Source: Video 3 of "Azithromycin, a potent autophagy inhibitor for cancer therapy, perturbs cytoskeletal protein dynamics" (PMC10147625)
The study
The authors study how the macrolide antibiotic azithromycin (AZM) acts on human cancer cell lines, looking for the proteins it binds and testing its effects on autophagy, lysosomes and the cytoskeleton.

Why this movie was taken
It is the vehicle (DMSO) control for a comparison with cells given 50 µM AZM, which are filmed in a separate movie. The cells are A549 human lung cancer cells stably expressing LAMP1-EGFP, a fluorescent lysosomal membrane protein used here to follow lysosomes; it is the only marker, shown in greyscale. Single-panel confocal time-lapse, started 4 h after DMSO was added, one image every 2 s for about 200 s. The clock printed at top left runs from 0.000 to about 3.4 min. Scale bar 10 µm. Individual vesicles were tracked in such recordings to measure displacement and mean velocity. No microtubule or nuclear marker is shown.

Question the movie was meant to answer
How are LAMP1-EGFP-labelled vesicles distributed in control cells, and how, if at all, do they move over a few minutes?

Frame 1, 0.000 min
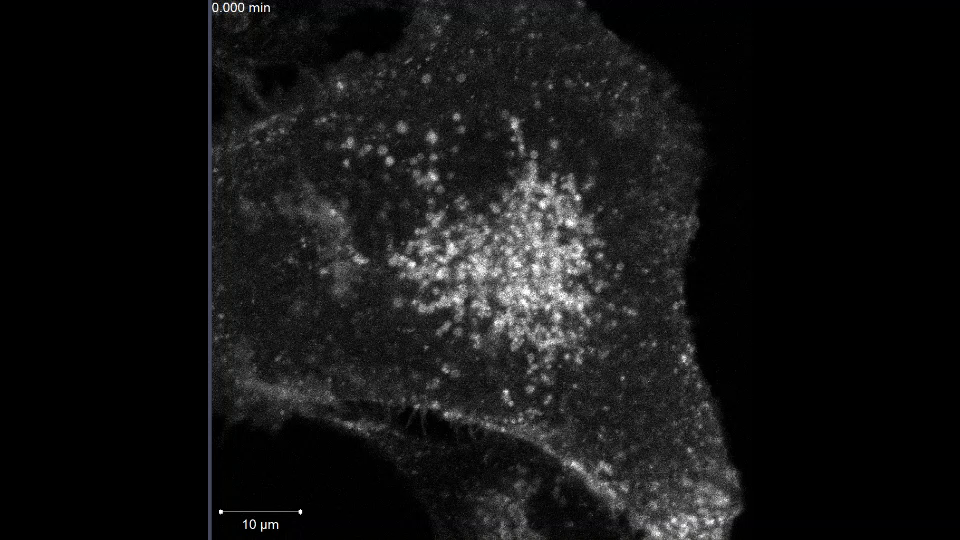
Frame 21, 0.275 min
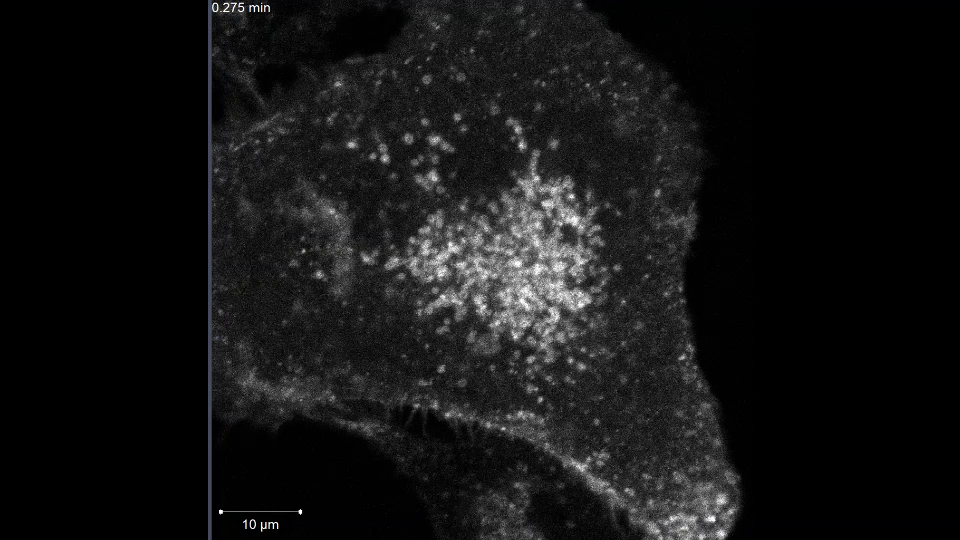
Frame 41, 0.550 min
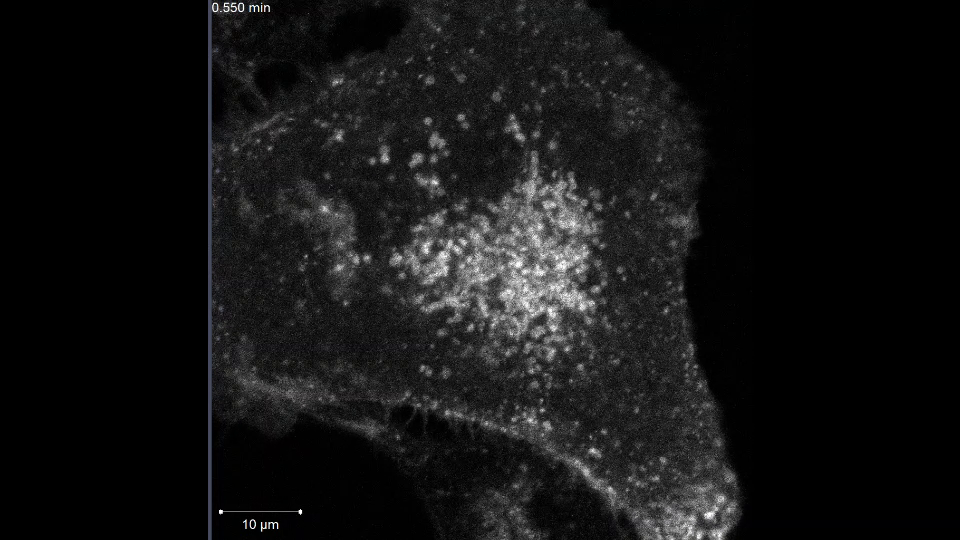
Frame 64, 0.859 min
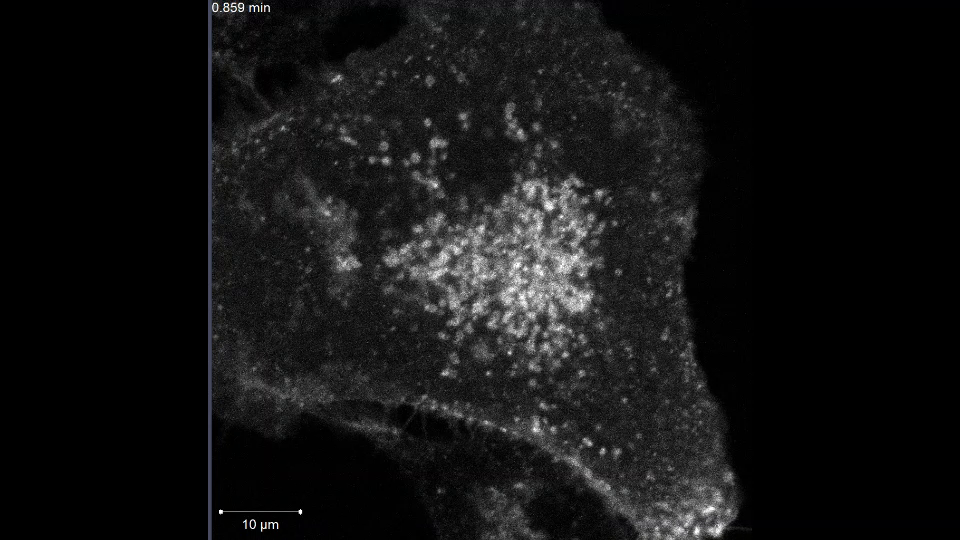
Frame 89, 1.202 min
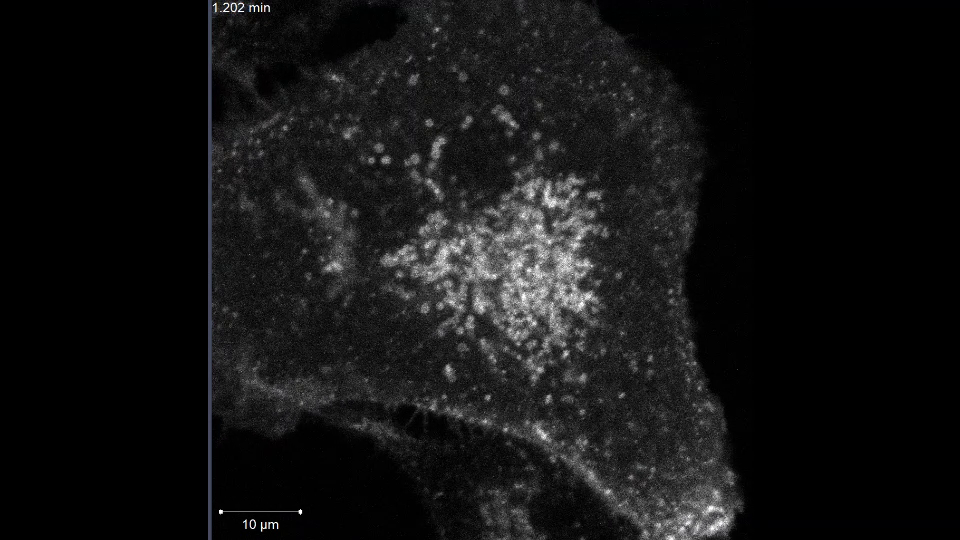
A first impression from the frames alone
LAMP1 vesicles progressively outline a rounded compartment about 8 µm across, and the cluster margin comes to follow its curve. Seen: early on this is a loosely bounded dark area and the adjoining cluster margin is roughly oblique. From about frame 121 it reads as a disc darker than the surrounding cytoplasm, with vesicles over its top and inner side. From about frame 179 a file also borders its outer side, and the cluster edge facing it looks concave. The notes record the exclusion but not this sharpening. Inference: an unlabelled body (nuclear lobe, micronucleus, large vacuole or lipid store) may be rising into the plane, moving or growing while lysosomes gather at its surface. It looks small for a whole interphase nucleus, although a section through the nuclear cap would also look small. Slow focal drift is the main rival.

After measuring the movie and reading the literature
A steady dark disc ringed by lysosomes
In one control cell a round lysosome-free zone, probably part of the unlabelled nucleus, is present from the first frame and does not detectably grow over 200 seconds, while the lysosomes around it rearrange and cover its edge only slightly more.

Two tests cannot be run: there is no DNA label or z-stack to identify the compartment or exclude focal drift, and only one control LAMP1 cell was filmed. One measure also went partly the reader's way: the rim fills slightly.

The first reader saw lysosomes gradually outline a round compartment about 8 µm across, and suspected a body rising, moving or growing. The compartment is real. The growth was not found.

The file holds 100 distinct images repeated to 250 frames. Averaging shows the disc in the first block, frames 1-19, when it is the darkest and cleanest patch of its size in the field. Over 200 s its area goes from 2,744 to 2,986 px without a rising trend (rho -0.37) and its brightness relative to cytoplasm from 0.65 to 0.66. When I shrank the real disc artificially in early images, growth of 8 px and 4 px in radius was detected, 2 px was not clearly. So growth above about 0.5 µm is unlikely; less remains possible.

The rim tells a mixed story. Away from the main cluster, vesicle cover rises by 0.02-0.13 in 9 of 9 settings, significantly in 8. But 3 of 6 rings placed elsewhere in the cell rise likewise, and the largest gap narrows in some settings and widens in others. I therefore keep a slight filling-in, not shown to be specific to the disc.

Other changes help the impression. A bright vesicle group slides about 45 degrees along the upper rim at constant radius, ending over the top. The cluster margin, concave from the start, withdraws by about 1 µm over part of its face. Bleaching lowers grey levels by about 15%. The outer ring darkens late, which a small focus change or a sub-micrometre shift of the body would also give; detail is lost in some regions but not others.

By inference the disc is most likely a section through the nucleus. Similar dark, lysosome-bordered discs are marked as nuclei in the drug-treated cells, and fixed A549 cells show lysosomes crowding stained nuclei. Against this, the disc is smaller and less dark than those nuclei, and the authors did not mark it. A micronucleus or vacuole stays open.

The source paper shows this cell at time zero, disc included, without comment in the passages read. A slow lysosome cloud beside the nucleus is well known (PMC4930482). What is left as new is a single sliding event with no test of guidance. I score the finding low.

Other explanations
1. Slow or tilted focal drift (contributor, about 30%): explains late darkening of the outer rings. Against a large shift: detail of ventral dots 0.197 to 0.191, cluster 0.683 to 0.649; for some shift: bottom right 0.53 to 0.43, top 0.197 to 0.167. No z-stack, so cannot be closed.
2. Bleaching: cytoplasm falls 29.4 to 24.8 grey levels; explains raw darkening of the disc, and a dimmer cluster gives less haze.
3. Growing or rising body: no area growth; under about 0.5 µm is below detection, and the outer-ring darkening and lower-right shift would fit it. About 10%.
4. Static micronucleus, vacuole or lipid store: no marker; about 25%.
5. Lysosomes gathering at this surface in particular: non-cluster occupancy does rise slightly, but so do 3 of 6 control rings. About 12%.

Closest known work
PMC4930482 (passages opened): late endosomes form a relatively immobile cloud beside the nucleus in confocal time-lapse, nuclei drawn as dashed outlines. Same arrangement; different cells and dye; the passages read do not describe vesicles sliding along a nuclear edge. Left as new: at most that one sliding event. PMC10147625 (source, passages opened): vesicle-bordered nuclei. Not opened, search summaries only: PMC8938454 and PMC10354229 (control of perinuclear lysosome position), PMC8774281 (lysosome trajectories in cancer cells).

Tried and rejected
My first reading, that rim occupancy does not rise, was too strong: it rested on one threshold and was narrowed after nine settings and six control rings. All-round count rho 0.55, 19-23 of 24 sectors, goes with the reader. Inner brightness rho 0.45 in a check (disc gets less dark), 0.36 in a check. Dots inside rise 1.75 to 3.1. Hull deficit: no trend; margin curvature unstable after image 64. First fade-in control crashed in a check because the detector found no disc; rerun by ring brightness in a check. First growth control began from an enlarged disc and was replaced by rescaling the real one. Local registration shifts up to 2.4 px, bottom region 0.6 px or less. No test of sliding against free motion was run.

